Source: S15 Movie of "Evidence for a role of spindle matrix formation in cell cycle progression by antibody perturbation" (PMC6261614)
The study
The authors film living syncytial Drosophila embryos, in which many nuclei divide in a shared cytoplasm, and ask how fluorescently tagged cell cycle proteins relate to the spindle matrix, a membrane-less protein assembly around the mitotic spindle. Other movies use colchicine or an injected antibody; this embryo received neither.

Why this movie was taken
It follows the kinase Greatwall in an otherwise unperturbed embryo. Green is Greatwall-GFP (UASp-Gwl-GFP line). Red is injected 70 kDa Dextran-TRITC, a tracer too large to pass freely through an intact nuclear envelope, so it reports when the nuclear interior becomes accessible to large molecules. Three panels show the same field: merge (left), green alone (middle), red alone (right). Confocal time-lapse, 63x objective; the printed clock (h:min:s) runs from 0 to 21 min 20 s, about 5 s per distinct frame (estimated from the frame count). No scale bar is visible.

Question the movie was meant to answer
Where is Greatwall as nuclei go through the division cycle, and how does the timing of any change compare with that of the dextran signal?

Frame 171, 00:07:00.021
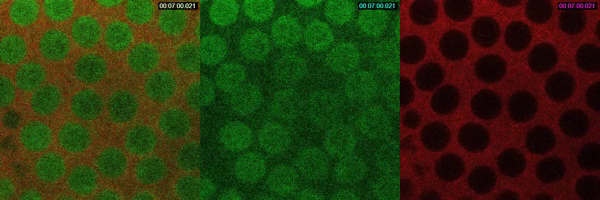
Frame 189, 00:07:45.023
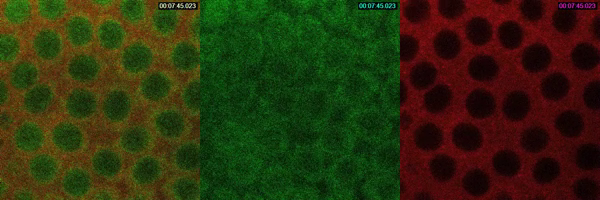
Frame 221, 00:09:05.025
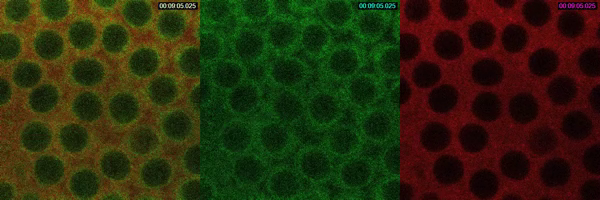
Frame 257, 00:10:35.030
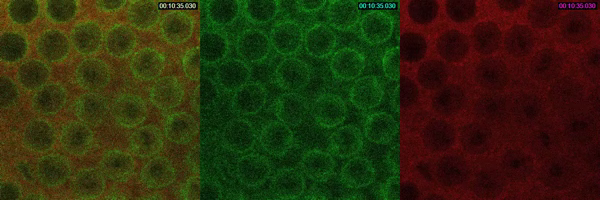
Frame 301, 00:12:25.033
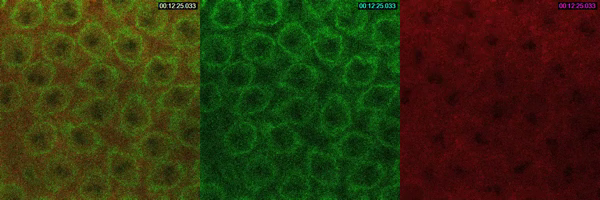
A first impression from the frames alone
Greatwall gathers around nuclei in two steps: broad halo, then thin rim as the barrier opens. Seen: from about 7:45 a broad, patchy perinuclear halo forms around dextran-tight nuclei. As dextran enters (about 10:00 to 11:35) it becomes a thin, brighter outline that persists when dextran is even on both sides. Dextran forms no matching halo, so this is not simply available cytoplasm. Inference: Greatwall may first bind surrounding ER-like membrane and then tighten onto envelope remnants, or pore disassembly may expose sites. The rim would be a local place to restrain PP2A-B55 through Endosulfine. The coupling of rim sharpening to opening is not explained by the background.

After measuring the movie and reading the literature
Greatwall rims the mitotic nucleus like ER
After leaving the nuclei of one fly embryo, the cell-division kinase Greatwall formed a soft halo and then, as the nuclear barrier opened, a brighter and thinner rim around all 15 nuclei measured, much as the endoplasmic reticulum does in the same paper's other movies.

The test that would settle the mechanism, Greatwall beside an ER marker in one embryo, is not in these movies. What follows is one Greatwall embryo compared with separate ER embryos.

Greatwall is a kinase that helps hold the phosphatase PP2A-B55 off during mitosis. Here it leaves the nuclei while they still exclude 70 kDa dextran, as the paper reports. The first reader noticed it then collects around nuclei in two forms. That is real.

There is no perinuclear excess before export (56.5 near, 58.2 far); afterwards a broad one appears (67.9 near, 58.5 far), and ring contrast before opening is positive in 15 of 15 nuclei. As dextran enters, pooled contrast triples to 0.44 and the outer half-width narrows from about 3.5 to 2 pixels. Contrast and absolute ring brightness rise in 15 of 15 nuclei, with distant cytoplasm within 6%. Pooled dextran is lower at the rim than outside. Early on, slight cytoplasmic depletion helps the contrast, and the thin state broadens again by about 110 s.

Contrast reaches its midpoint a median 5 s after dextran half-entry: after it in 11, equal in 2, before it in 2 of 15. Absolute brightness follows at 27 s. But mitosis sweeps across this field, and once position is removed export time predicts the rim as well as dextran does (0.65, 0.66). A causal link is not shown.

The paper's ER movies suggest what the rim is. In S18 (colchicine, dextran) Pdi-GFP contrast rises in 27 of 27 nuclei, 0.09 to 0.28, a median 27 s after dextran half-entry. Against a tight match, rim and dextran times hardly correlate there (0.08), thinning is noisy, and the ER ring brightens less than Greatwall's. S17 strengthens as tubulin enters, and the ER ensheathes the spindle in S16 and S17, as Greatwall does. An earlier study describes this ER sequence. By eye, Ran lacks the halo; Cyclin B gains a thin rim after opening, but around a bright interior. The simplest reading is that exported Greatwall sits on perinuclear ER and spindle envelope, and the membranes tighten. Extra affinity at opening remains possible; PP2A-B55 control is untested.

The source passages read do not mention it. Fig 8A shows the halo uncommented; the diagrams omit it. PMC13701656 shows Greatwall on a spindle envelope in oocytes. New here is the mitotic, timed version: a new case of a known kind. The next test is whether the Greatwall-to-ER ratio changes at opening.

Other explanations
1. Greatwall gains new binding sites at opening (envelope remnants, disassembled pores, lamin) beyond ER condensation. About 20%. For: absolute ring rises about 23% with flat far cytoplasm, more and earlier than the ER marker in S18; Cyclin B also gains a rim around opening. Against: ER alone gives a rise of the same kind; different embryos, markers and drug make the amounts hard to compare.
2. The halo is a plume of protein leaving the nucleus. Below 5%. Against: contrast is steady from -130 to -40 s while nuclear Greatwall is falling to its floor; free protein spreads over these distances in seconds (general knowledge).
3. Freely diffusing Greatwall, or cytoplasmic depletion raising contrast. Below 5% as the whole cause. Depletion does contribute early (far about 60 to 56), but absolute ring rises in 15 of 15 and dextran shows a pooled deficit. No soluble GFP control exists among the movies.
4. Imaging or analysis artefact. Below 3%. Against: held-out frames, simultaneous dextran channel, no saturation.
5. Non-native affinity of the overexpressed UASp fusion. About 10%, can coexist with the best explanation. Against: endogenous Greatwall surrounds the oocyte spindle.

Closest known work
Nearest: PMC13701656 (opened in parts): GFP-Greatwall and endogenous Greatwall surround the metaphase I spindle in Drosophila oocytes as a 'spindle envelope', colocalising with the transmembrane protein Axs and persisting after cold treatment. Same: Greatwall as a hollow envelope. Left as new: syncytial mitosis, and the halo-to-rim sequence timed against barrier opening, not given in the passages read.
PMC4331435 (opened in parts): Pdi-GFP ER gathers at the nucleus and reorganises at breakdown in the same kind of embryo. Same membrane sequence; no Greatwall in the passages read.
PMC9465306 (review, opened in parts): Greatwall becomes cytoplasmic in prophase; no membrane rim in the passages read.
PMC3718974 (Wang 2013): not in the open collection. Larouche 2021: cited in the review, not found, not opened. Either could already show a membrane pool.
PMC3154958 and PMC3154957: search openings only.

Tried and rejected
A first radial profile aligned to a mixed dextran/green edge blurred the rim after opening; a held-out ridge-aligned profile replaced it. The r=0.94 was not taken as proof of coupling, since export time does equally well once position is removed (0.65 vs 0.66). The first S17 profile printed badly (a NaN bin) and was redone. S16 measurement failed on a tracking error, so S16 is by eye only. S7 and S9 were judged by eye, not measured. Halo near/far values, rim width and dextran deficit were pooled, not counted per nucleus.

